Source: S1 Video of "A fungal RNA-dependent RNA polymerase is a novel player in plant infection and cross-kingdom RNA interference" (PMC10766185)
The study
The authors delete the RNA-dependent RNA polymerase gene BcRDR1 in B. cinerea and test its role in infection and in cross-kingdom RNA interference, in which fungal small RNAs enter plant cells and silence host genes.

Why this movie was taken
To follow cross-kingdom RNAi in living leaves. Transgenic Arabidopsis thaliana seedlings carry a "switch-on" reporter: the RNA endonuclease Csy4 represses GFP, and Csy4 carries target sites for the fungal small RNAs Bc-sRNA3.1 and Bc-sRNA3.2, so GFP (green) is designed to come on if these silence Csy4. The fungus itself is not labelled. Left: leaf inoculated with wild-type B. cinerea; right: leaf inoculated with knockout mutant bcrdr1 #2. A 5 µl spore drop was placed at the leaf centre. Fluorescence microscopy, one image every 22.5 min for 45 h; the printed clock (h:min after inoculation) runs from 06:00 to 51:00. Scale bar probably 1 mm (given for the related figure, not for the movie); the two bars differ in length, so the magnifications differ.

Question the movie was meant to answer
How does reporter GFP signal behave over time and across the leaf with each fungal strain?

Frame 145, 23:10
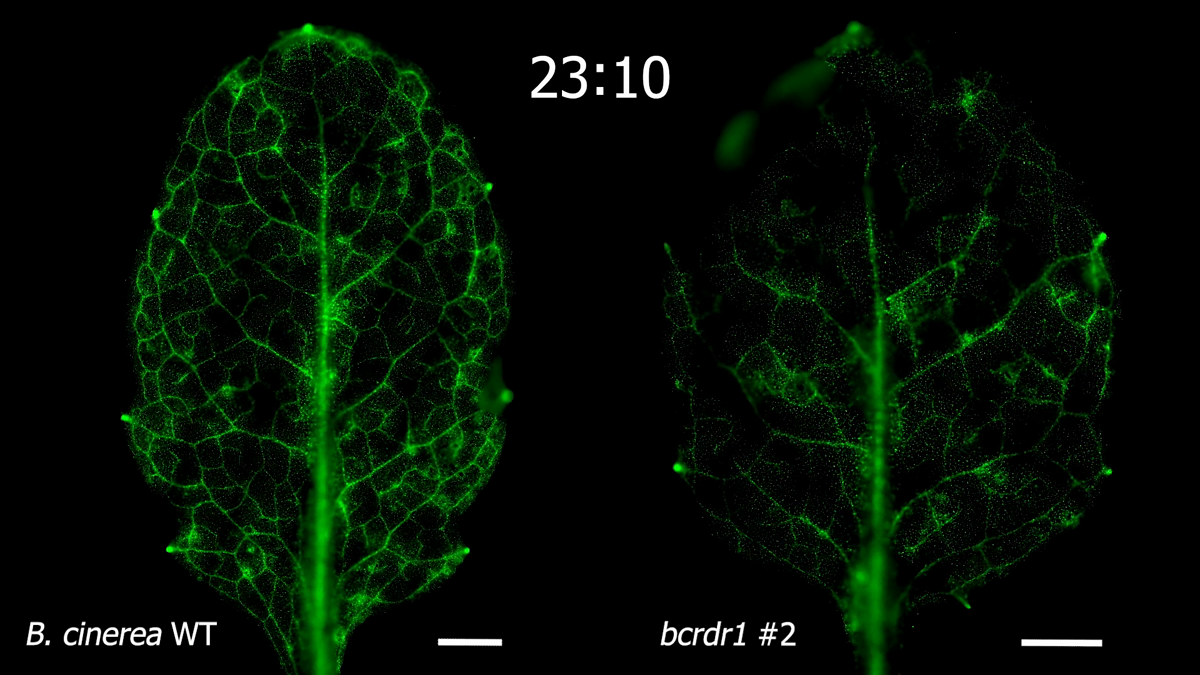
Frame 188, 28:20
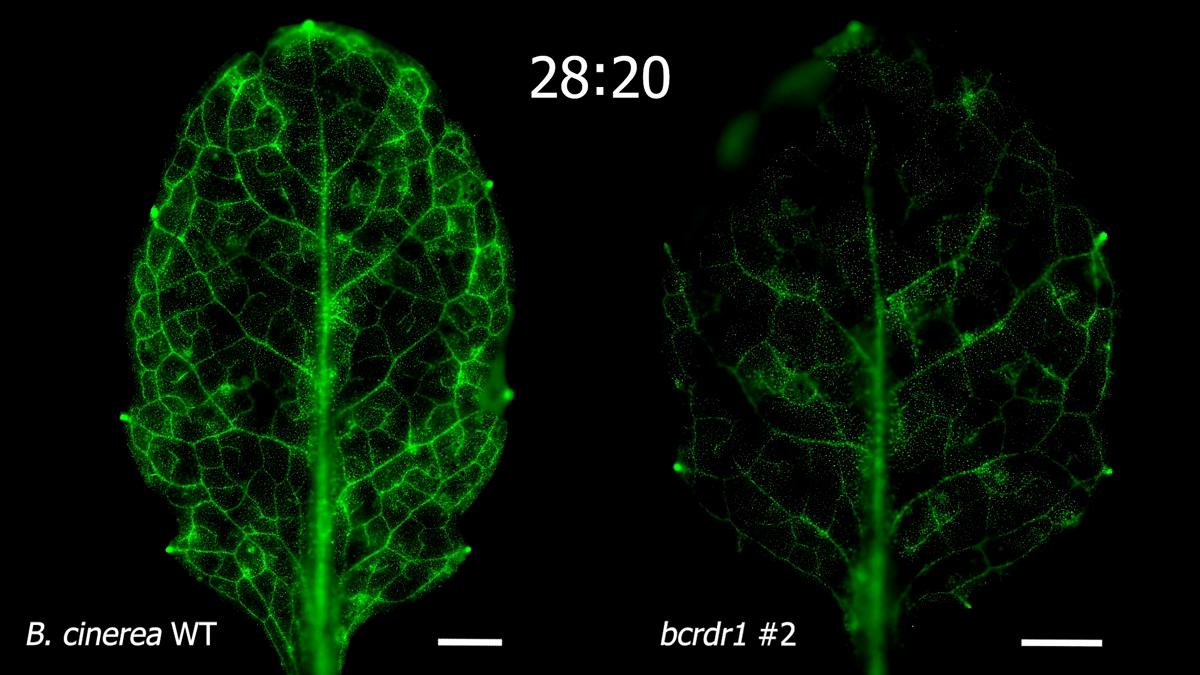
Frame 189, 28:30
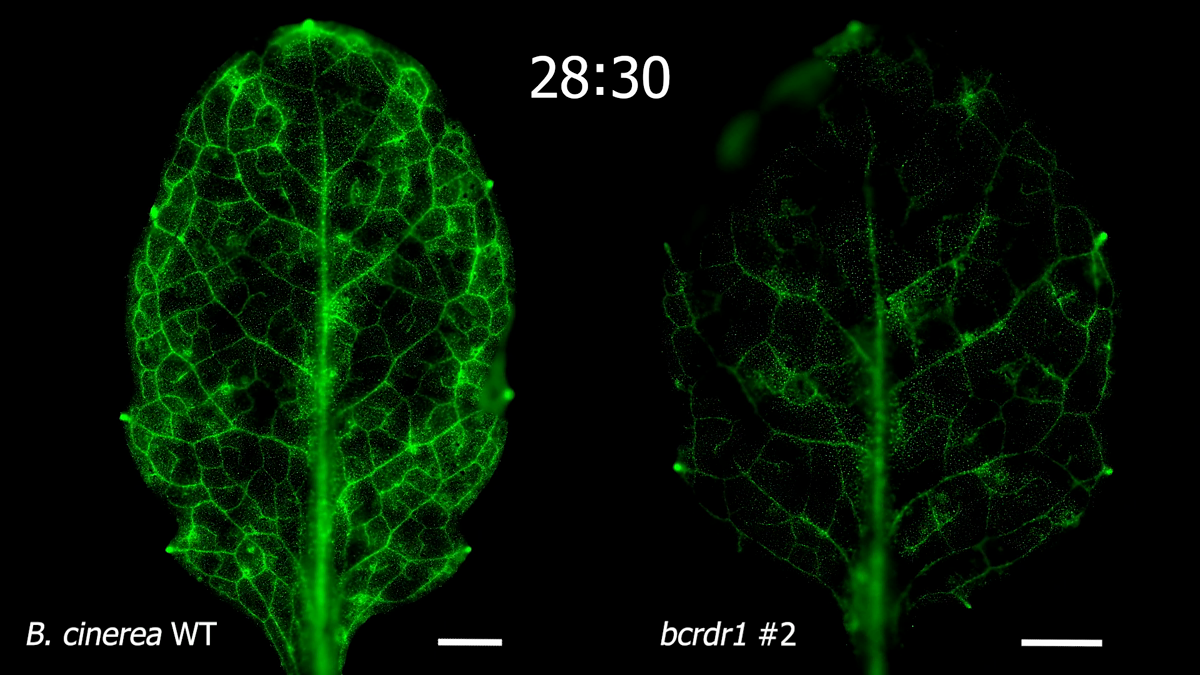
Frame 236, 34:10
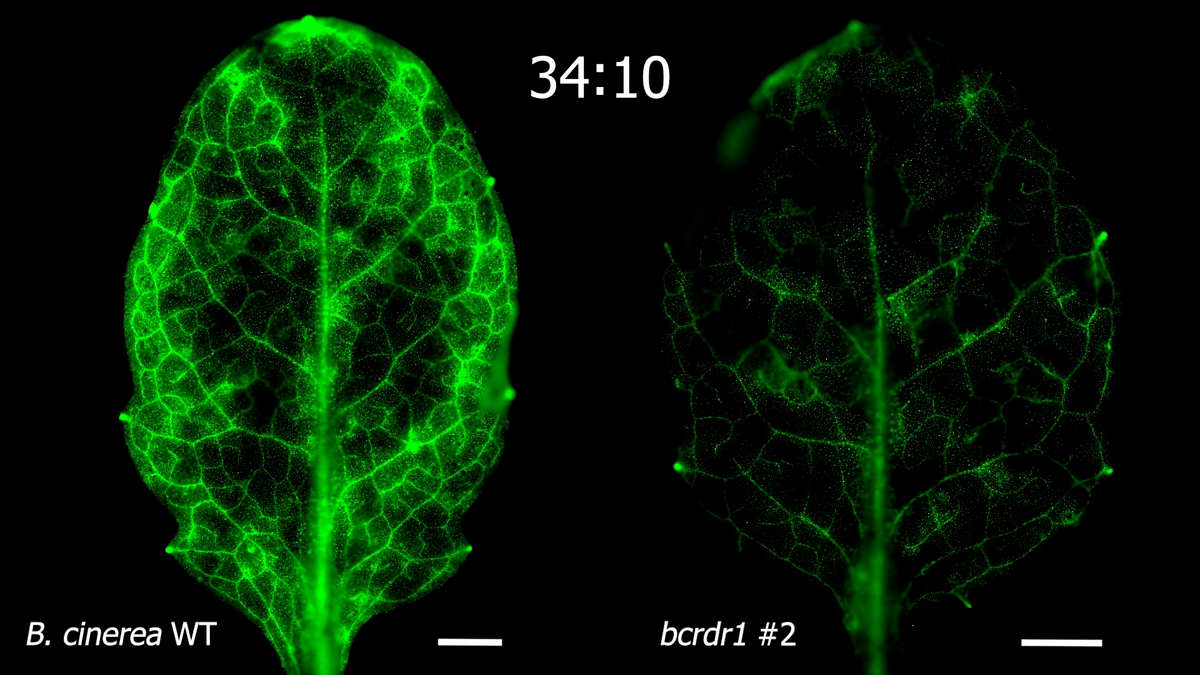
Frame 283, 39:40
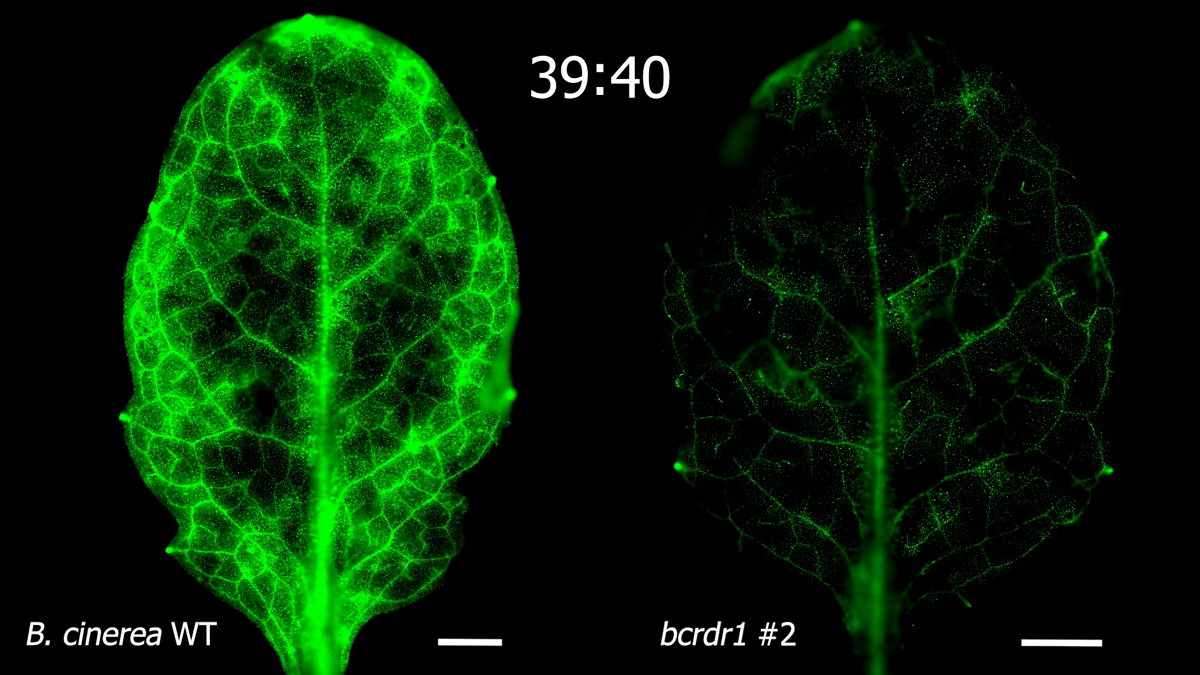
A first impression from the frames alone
Reporter gain forms an outer ring, leaving the inoculated centre as the dimmest, latest zone. Seen: from about 23 h the areoles enclosed by marginal vein loops fill first, then the tip and later the base, while an oval region on both sides of the central midrib stays dim and gains late. No front leaves the centre. Expectation from the design: small RNAs delivered under the drop should switch cells on there first. Inference: a mobile factor could collect at vein ends along the transpiration stream, the centre could be actively suppressed, damaged or acid-quenched, or margin cells could simply express the reporter more strongly under stress.

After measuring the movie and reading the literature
Leaf edge outshines centre; spores covered whole leaf
In one leaf infected with normal grey mould the silencing reporter becomes two to three times brighter near the edge than in the middle, but a faint edge bias was there from the start and a cover glass had spread the spores over the whole leaf, so the pattern does not show a signal leaving a central infection.

Untested first: the fungus was not mapped in this leaf, the drop was not moved, and no scrambled-target GFP plant exists. What causes the ring is therefore inference.

What is seen. In the one wild-type-infected leaf filmed, tissue between the veins becomes brighter near the edge than beside the midrib: 16 of 18 sectors at 34 h and again at 45.5 h. At 46 h the levels are 144 against 55 units. Saturation does not make it.

Two parts of the reader's account need trimming. The ring does not begin at 23 h: a weaker edge bias exists in 14 of 18 sectors at 11.7 h. My first test missed this because its outer blocks lay off the leaf; without them brightness falls inwards at baseline (rho -0.29), 23 h (-0.41) and 34 h (-0.73). The gradient steepens through the main rise, then partly relaxes. And the centre is dim rather than unresponsive: measured on its own scale it lags by 2.4 h, rises about 12-fold against 15-17 at the edge, and keeps gaining to about 43-51 h.

The interpretation fails on its premise. A cover glass dispersed the spores over the whole leaf (legend), and the authors gave this answer when a referee asked how a central drop could light a whole leaf. No front should leave the centre. With a local drop on adult leaves GFP does appear at the site, strongest at and beyond the lesion edge.

Two ordinary causes are favoured. The reporter or leaf has an edge bias: 2 of 2 water-treated leaves brighten in sectors along marginal loops and teeth, partly meeting the reader's own refuting test. And infection may lead at the edge: all signal lost up to 48 h is lost there, from about 35 h, and one non-reporter leaf clears first at its margin.

Evidence against this reading: the water pattern is weaker and patchy; edge loss follows the ring and is mostly on one side; the mutant leaf's areoles show no edge filling, so the full ring needs the wild-type fungus; and the second wild-type leaf, which should share the geometry, lights almost evenly. That last point equally weakens any novel reading.

Transport to vein ends has no positive evidence. Low oxygen under glass, promoter effects and central damage stay open. The nearest opened papers are the source and the earlier GUS reporter (PMC7297541), which saw no distal spread. What is left as new is a gradient measured in one leaf, visible in Figure 4B but undescribed. Low interest.

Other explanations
1. Mobile factor or fungal small RNA collecting at vein ends (about 5%). For: veins and margin bright; authors suggest spread beyond the front. Against: spores everywhere; edge bias without fungus in 2 of 2 leaves; the oomycete GUS reporter showed no distal spread. No test of movement here.
2. Central damage (about 15% as a contributor). For: dark round holes in the dim zone; S10 wild type fails beside the midrib. Against: the centre keeps gaining, to about 43-51 h, and nothing is lost there before 50 h.
3. Low oxygen under glass slowing GFP maturation or expression in the centre (about 10%). For: GFP needs oxygen (abstract), Botrytis sites are hypoxic (abstract). Against: no oxygen data; mutant areoles have no dim centre; S10 wild type lit throughout.
4. Promoter effect: uneven Csy4 (AtPRXIIF promoter) or GFP (EF1) expression (about 10% as main cause). For: water leaves, early bias. Against: mutant areoles do not fill.
5. Imaging: shading, field stitching, clipping, jumps, saturation (<5% as whole cause). Fixed shading could add to the early bias and is not excluded as a part; it cannot make the 34 h/23 h gain fall inwards. Saturation excluded.
6. Acid quenching: no data, cannot tell.

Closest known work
PMC10766185 (source, opened): same leaf; explains whole-leaf activation by cover-slip dispersal; reports GFP strongest at and beyond the infection front on adult leaves. Left over: the numerical margin-centre gradient in one leaf.
PMC7297541 (opened, passages): Csy4/GUS reporter for oomycete small RNAs; signal only around hyphae, no distal spread, scrambled targets silent. Same logic, other pathogen, no ring reported in what I read.
Abstract only, not opened: PMC11707877 (hypoxia at Botrytis sites), PMC4555221 (GFP chromophore and oxygen), PMC10359353 (Botrytis small RNAs in vesicles). They bear on rivals or background only.
Six searches showed no report of a margin ring of cross-kingdom RNAi.

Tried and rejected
My first block test said there was no gradient at baseline or 23 h; wrong, because outer blocks were off the leaf; corrected in a check and supported by sectors. A first tissue-loss count used a mask from about 42 h and missed early loss; redone with a 30-42 h mask. Saturation as cause. Vein density alone (ring persists with veins masked). Centre onset at 10% of rise: unreliable near clipped black, no claim. A ring in the mutant leaf: gone with veins masked. Figure pixels were not available to Python, so stills were judged by eye.

